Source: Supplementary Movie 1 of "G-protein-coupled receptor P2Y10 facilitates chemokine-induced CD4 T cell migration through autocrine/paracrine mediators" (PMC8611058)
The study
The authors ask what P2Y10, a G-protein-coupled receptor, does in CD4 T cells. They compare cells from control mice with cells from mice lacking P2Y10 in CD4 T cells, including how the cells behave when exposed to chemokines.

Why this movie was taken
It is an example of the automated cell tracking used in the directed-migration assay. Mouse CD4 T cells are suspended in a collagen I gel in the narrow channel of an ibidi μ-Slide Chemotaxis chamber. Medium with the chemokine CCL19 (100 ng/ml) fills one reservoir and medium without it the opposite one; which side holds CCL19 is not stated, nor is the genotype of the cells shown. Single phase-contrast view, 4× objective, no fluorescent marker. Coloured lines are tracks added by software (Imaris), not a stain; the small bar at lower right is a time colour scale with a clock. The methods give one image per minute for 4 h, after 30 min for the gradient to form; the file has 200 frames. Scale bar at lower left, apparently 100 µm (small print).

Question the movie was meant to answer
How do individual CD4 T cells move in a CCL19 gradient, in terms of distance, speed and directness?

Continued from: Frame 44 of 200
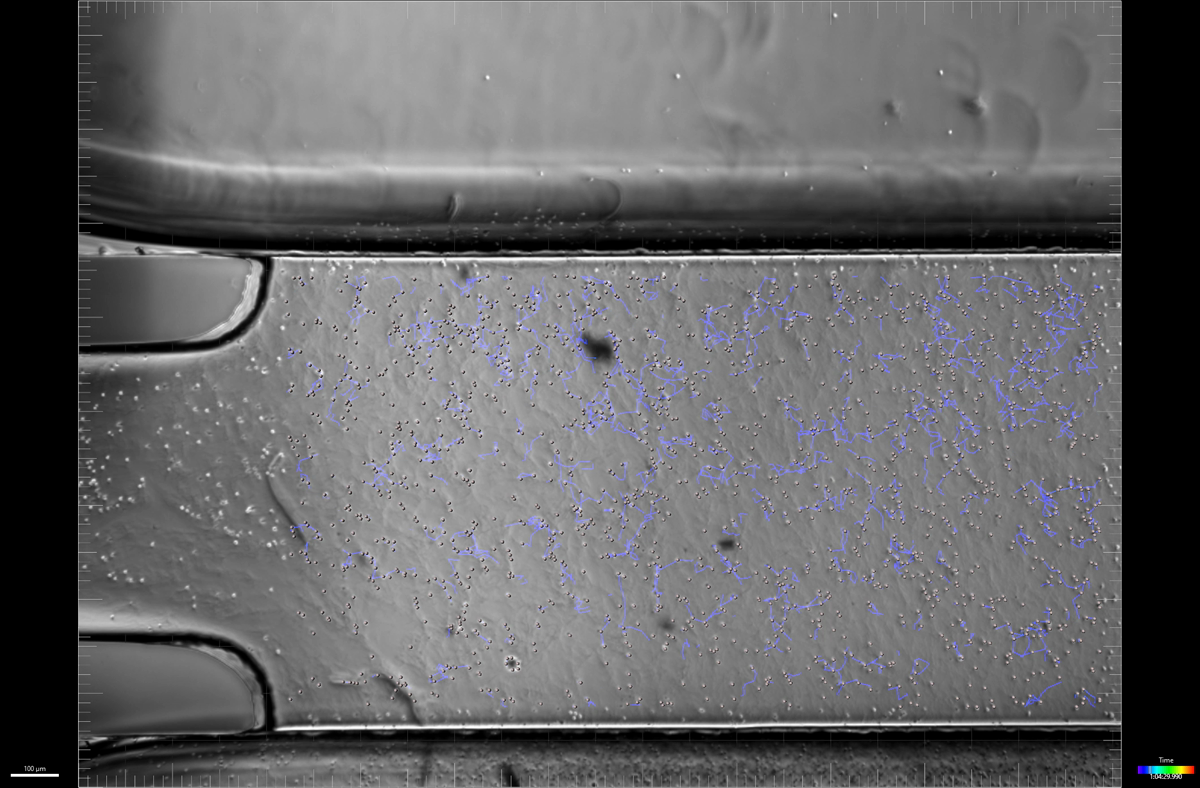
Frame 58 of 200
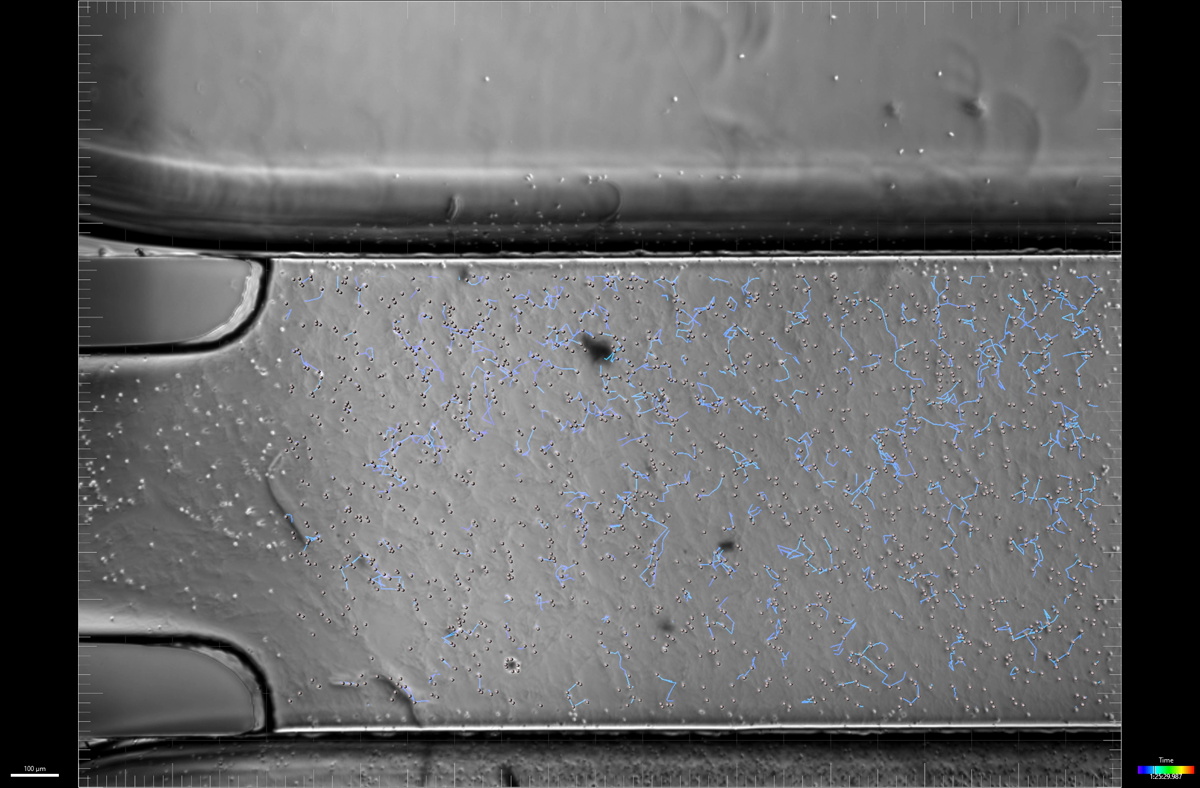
Loose cells keep gathering at the foot of the visible reservoir's shoulder. Over these 21 minutes, bodies there increase from about half a dozen to a dozen or more. They arrive from both sides: some come off the shoulder, away from the gel, and others drift in along the reservoir floor toward the gel, while none is seen travelling outward along the floor. Two distant bodies stay put, as expected of settled cells. Continued arrival argues against a single early wash-out, and the opposed directions favour passive collection along a line over guided exit toward CCL19.

Within the gel, at least six in ten T cells now keep their position over the interval. The movers turn often but lean slightly toward the visible reservoir, and recent track is about twice as dense in the half nearer it. Some paths wind 100 µm or more across or along the channel. CCR7 may be sustaining crawling while steering it only weakly. Zigzag paths that double back between the same cells are more likely identity swaps than real reversals. The chamber moves only about 3 µm, too little to explain the rearrangement.

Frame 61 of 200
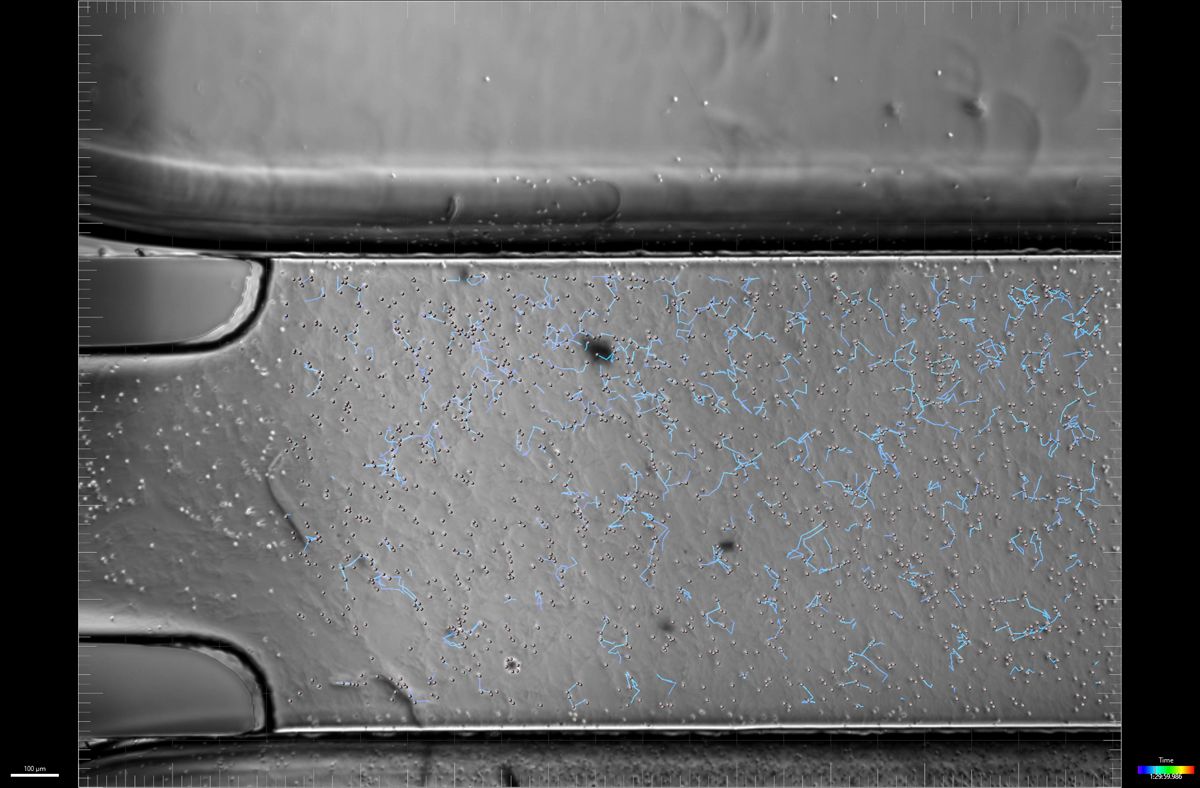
Within the gel, most CD4 T cells hold still while a few crawl and turn individually. Over these 4.5 minutes, recent tracks extend or are replaced, and the untracked groups near the filling port shift only locally. That fits short, weakly oriented steps, and the interval is too short to reveal a modest CCR7-driven bias.

The clearest movement is in the visible reservoir. One cell-sized body travels about 125 µm toward the gel in successive steps, roughly 28 µm per minute. That is faster than T cells usually sustain by crawling, so it is probably a loosely attached cell carried by fluid. A pair nearer the shoulder also moves toward it, and bodies along the foot slide the same way, toward the filling port. Several neighbours farther out stay put, probably because they adhere to the plastic. A shared current past attached cells fits best.

Bodies gathering at the shoulder's foot therefore include some arriving from the reservoir side, so their increase does not by itself measure exit from the gel.

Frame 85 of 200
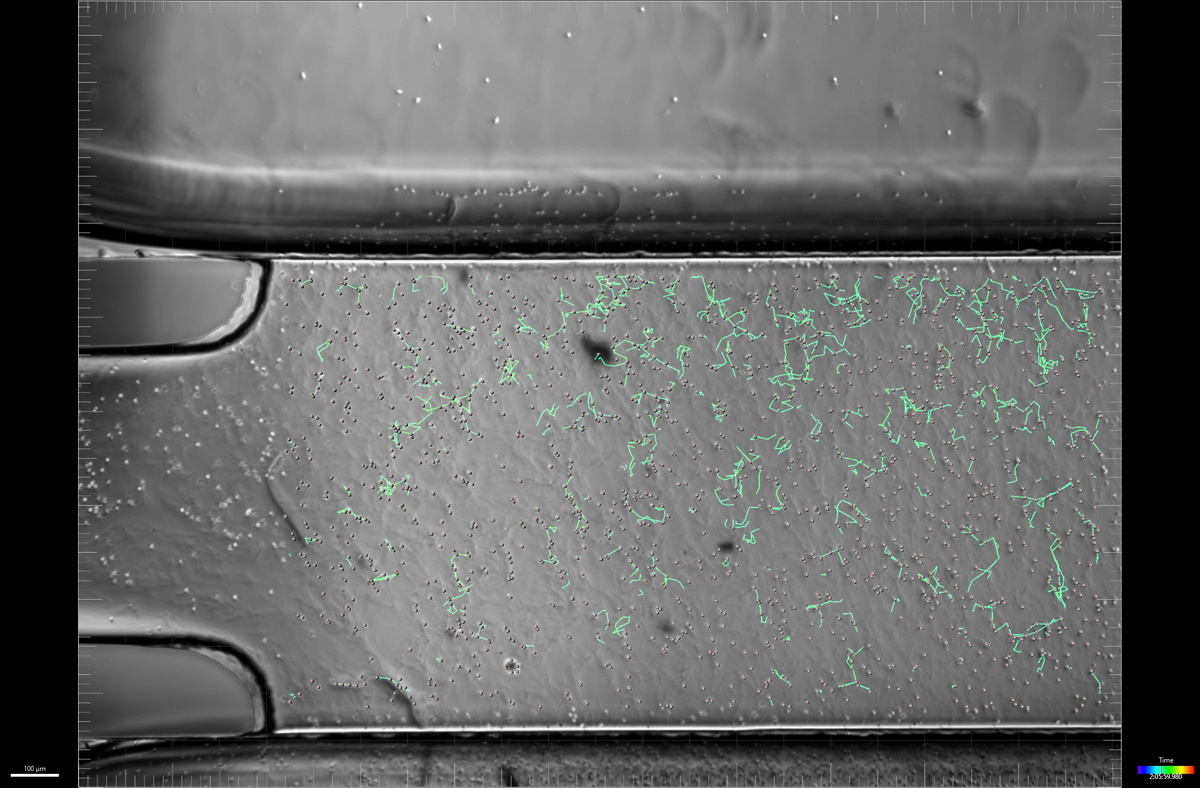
The CD4 T cells now move even more unevenly across the channel. Over these 36 minutes, recent tracks thin out further toward the far edge, leaving about two and a half times as much in the half nearer the visible reservoir. Cells there are only about one sixth more numerous, so closer packing cannot explain all of it, and clear steps are indeed more frequent per cell on that side. The steps lean slightly toward that reservoir, though most of the walk is random. If CCL19 enters there, higher CCR7 occupancy could raise motility (chemokinesis) and steer it weakly. Meanwhile fewer cells move at all: about half as many make a clear step as in the first 20 minutes.

The row at the shoulder's foot grows two- to threefold and lies about 20 µm nearer the gel, while the channel edges hold still. Bodies feed it from both sides, some moving toward the gel along the floor and others coming off the shoulder from the gel side, and almost all then slide along the foot toward the filling port at 7 to 9 µm per minute. So uniform a heading favours fluid or gravity over crawling. Several older bodies far out have not moved, probably because they adhere.

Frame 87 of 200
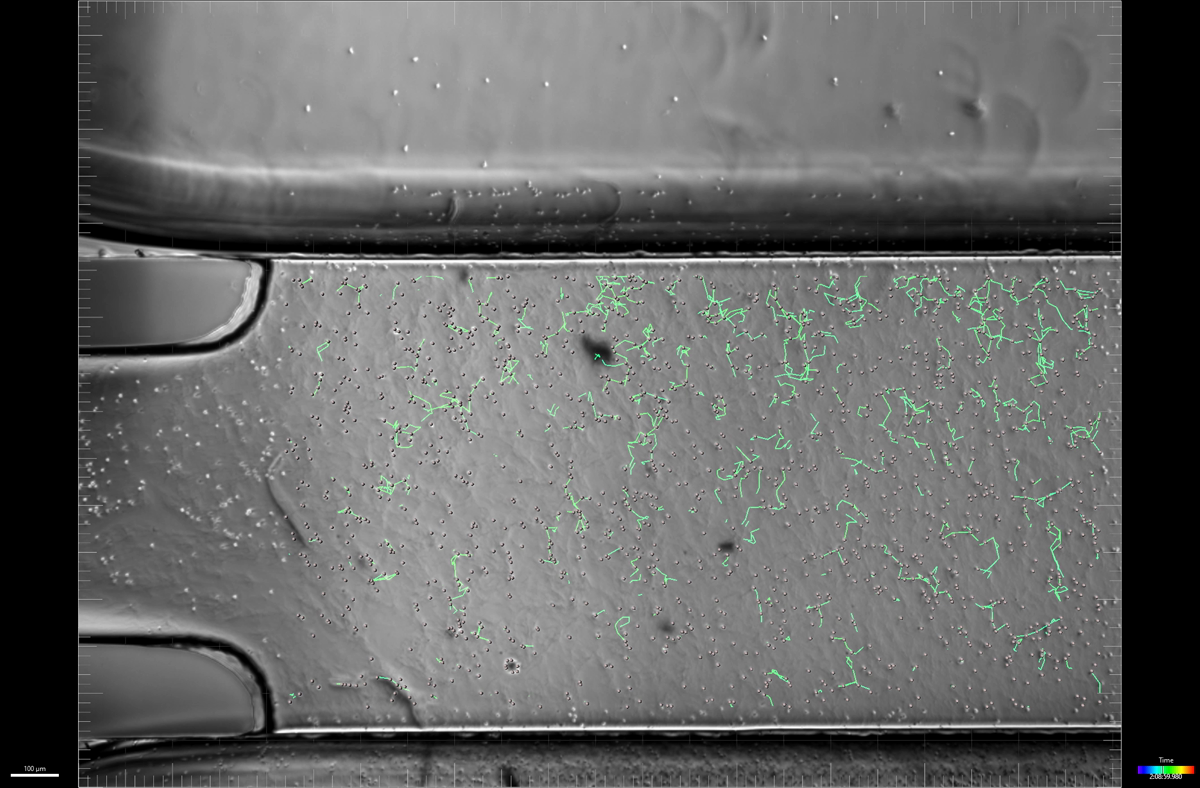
The cell-sized bodies on the reservoir floor are probably being carried toward the gel by fluid, not crawling. Over these three minutes, about eight of them on the filling-port side move the same way in steady steps, each covering roughly 70 to 110 µm. That is about 25 to 35 µm per minute, like the single traveller seen earlier and faster than T cells usually sustain. At least two neighbours among them, and those farther from the port, hardly move, probably because they adhere to the plastic while the others stay loose or suspended. Recent newcomers on the floor are thus largely in transit rather than settled. One moving body reaches the shoulder, so the row there can grow without any cell leaving the gel.

Within the gel, the T cells show only small local shifts and no common heading. Thus the reservoir flow does not visibly sweep them along, as expected if collagen holds them.

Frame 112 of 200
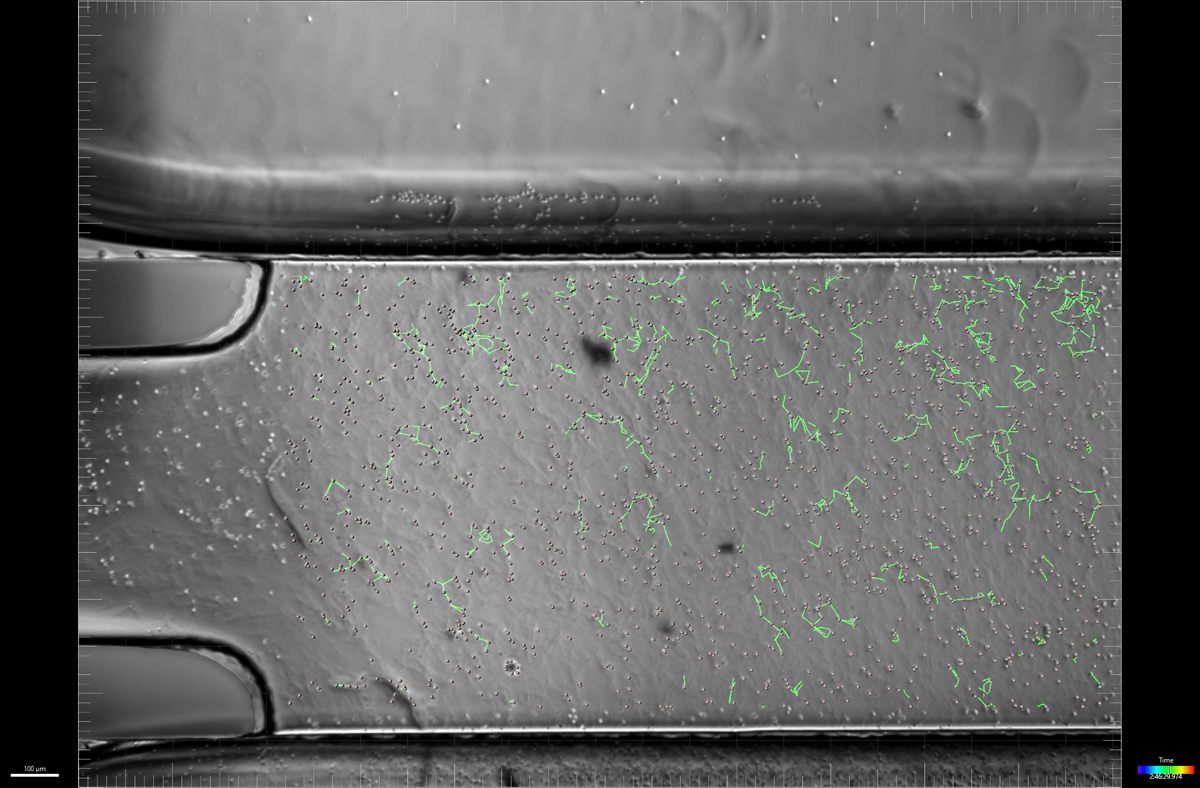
Most CD4 T cells in the gel now rest, and the few that move still lean toward the visible reservoir. Over these 37 minutes at least seven in ten positions are unchanged to within a few µm, and the number of cells making clear steps falls to about a third of its early level. New recent paths, some winding for roughly 100 µm, stay denser in the half nearer that reservoir, where cells are only slightly more crowded. Locally higher motility, perhaps CCR7-driven chemokinesis with weak steering, fits this; identity swaps may add to it. The general quieting could reflect CCR7 desensitisation, a changing gradient or failing cells.

In the reservoir, the bodies on the port-side floor have mostly cleared, while the row at the shoulder's foot has grown markedly, mainly in the stretch they were heading toward. It is fed by bodies carried in along the floor, by a few coming off the shoulder from the gel side, and by a steady slide along the foot toward the filling port. Others have appeared farther out, among several that have stayed put, so supply continues, but where the floor bodies start is out of view.

Tracks stop about 30 µm short of the gel edge, where bright unmarked bodies lie. The tracking therefore cannot show whether cells cross that edge, and a chemotactic exit would go unrecorded.

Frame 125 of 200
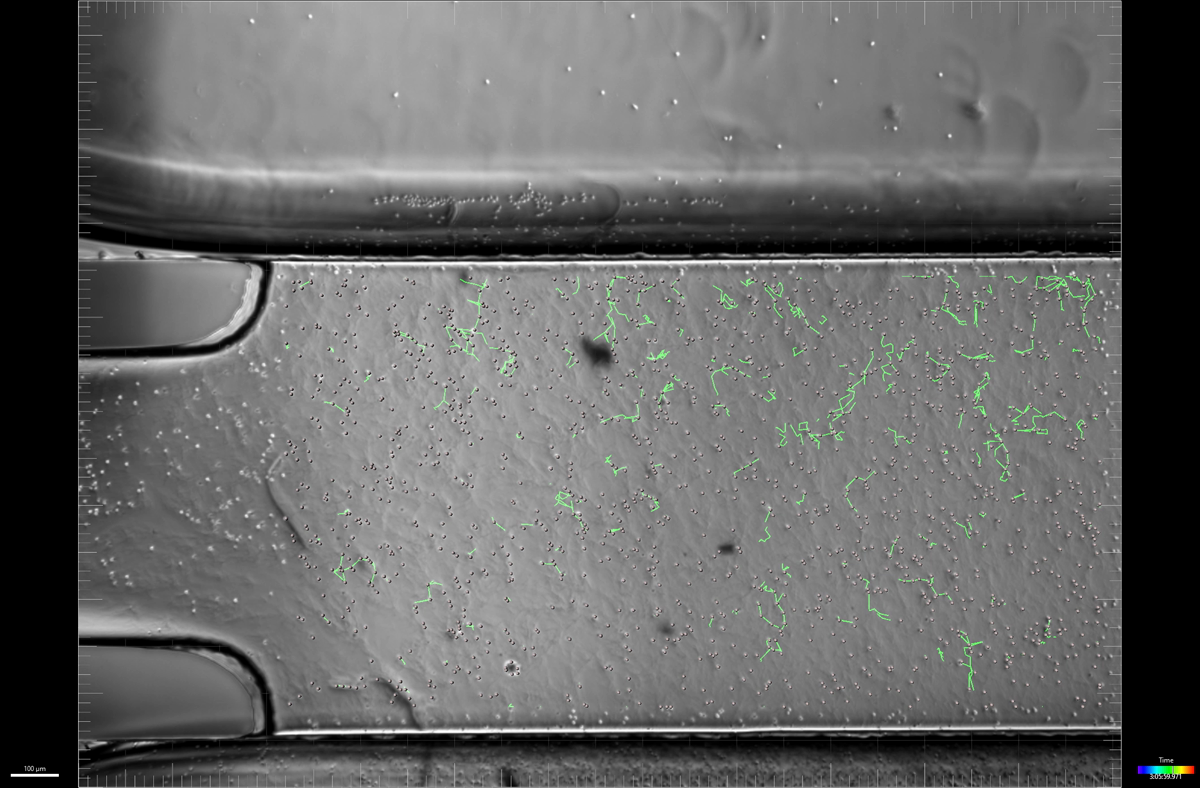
Most CD4 T cells in the gel stay where they are, and a small minority keeps up a slow, turning search. Over these 19.5 minutes about eight in ten positions are unchanged. The moving minority is larger in the half nearer the visible reservoir, where recent paths are three times as dense, and its lean toward that reservoir is now weak. Locally raised motility, perhaps through CCR7, would explain the difference better than packing, which is nearly even. The most directional trace runs obliquely for about 200 µm toward that reservoir, built up within about nine minutes. One cell would need over 20 µm per minute, so it is more likely several cells or linking errors than one strongly chemotactic cell. Straight segments just inside the gel edge follow the tracking limit and are probably false.

Most bodies far out on the reservoir floor stay put, but a few still travel toward the gel at over 20 µm per minute, so transport continues. At the shoulder's foot, the separate group farther from the port slides roughly 200 µm nearer it, about 10 µm per minute, and the main row compacts. The group keeps its order while it slides, as carried or rolling cells would, though crawling is not excluded.

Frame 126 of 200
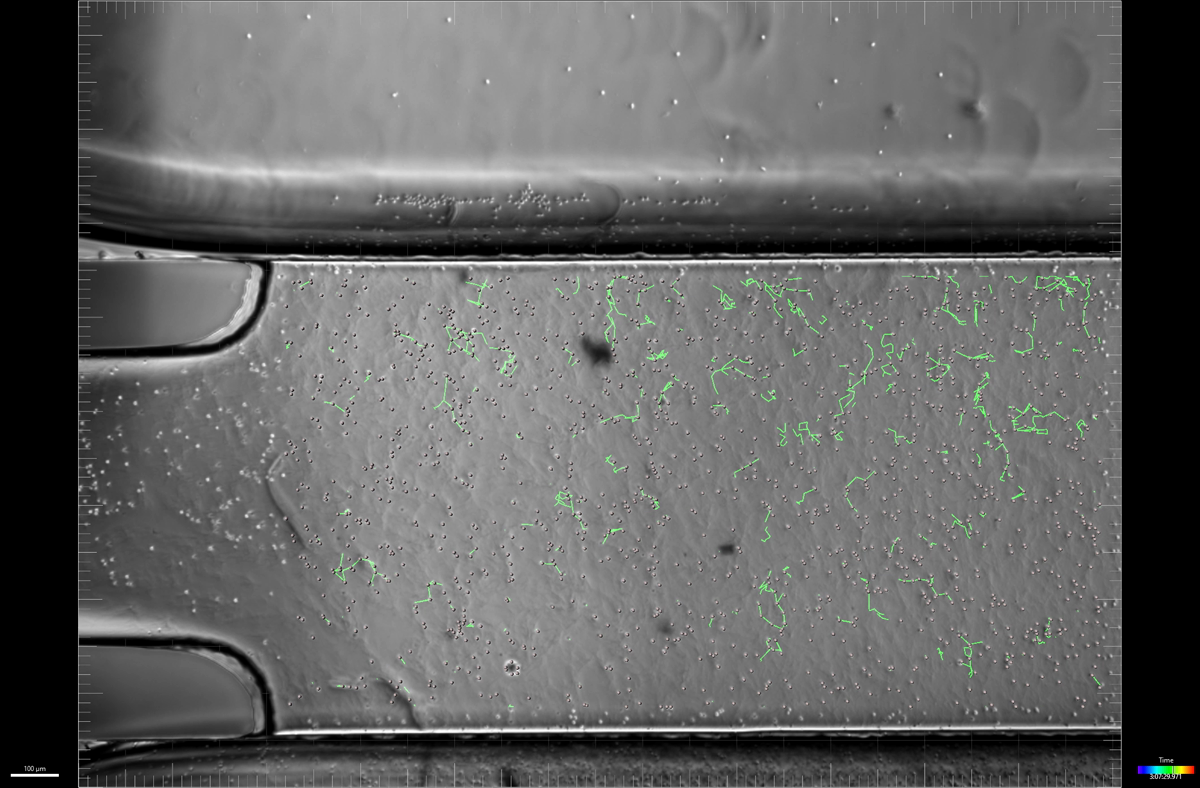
The CD4 T cells in the gel barely rearrange over these 90 seconds, and no shared heading appears. Many untracked cells near the filling port stay within a few µm while some shift slightly, and the chamber edges hold still. This again fits brief, uncoordinated crawling beside resting or trapped cells, and is too short to reveal a weak CCR7-driven bias. The long oblique trace toward the visible reservoir has broken into pieces, which supports several linked cells rather than one directed migrant. A new stretch of about 40 µm near the port-side crowd would also be fast for one cell.

In the reservoir, most distant bodies stay fixed, but at least one far out and probably a few nearer the shoulder move roughly 30 to 60 µm toward the gel, at about 20 to 40 µm per minute. Fluid is probably carrying loose cells past adherent ones. The shoulder row scarcely moves.

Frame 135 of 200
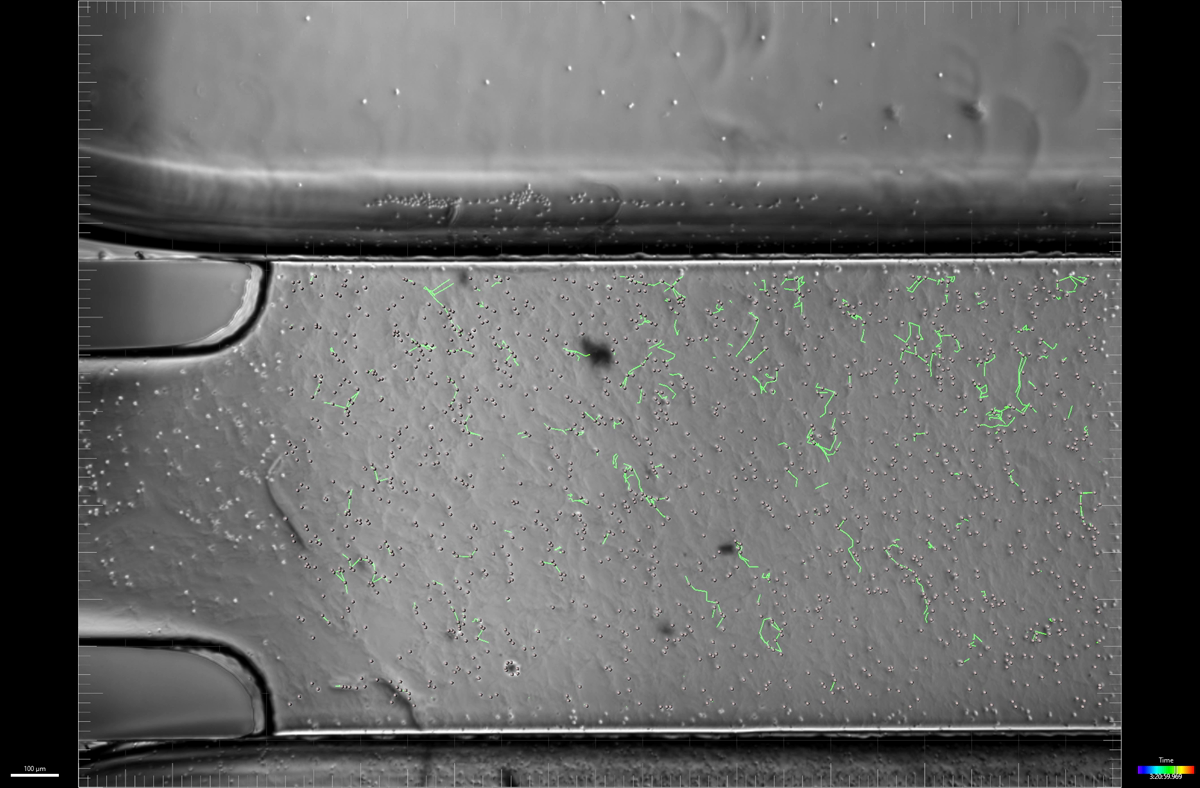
Most CD4 T cells in the gel are resting: over these 13.5 minutes more than eight in ten positions are unchanged, and only about one cell in eighty makes a clear step in any 90 seconds. The few movers turn locally, and their lean toward the visible reservoir is too weak to judge in so short a time. Recent paths remain denser in the half nearer that reservoir, but oblique paths of roughly 100 µm now also appear in the far half, so long displacement is not confined to one part of the gradient. CCR7 may be supporting motility without strongly steering it, though basal crawling would look similar. Near the gel edge, parallel straight segments suggest swaps between neighbours.

In the reservoir, many distant bodies stay put, but two on the port side leave their positions. Others then appear beside the shoulder, about 300 µm nearer the gel, consistent with continued transport at 20 to 30 µm per minute. At its foot, one body travels about 60 µm to join the row, while sparse ones beyond the opposite end shift toward it. Crawling could reach these speeds, but converging flow or settling along the contour is more likely than chemotaxis.

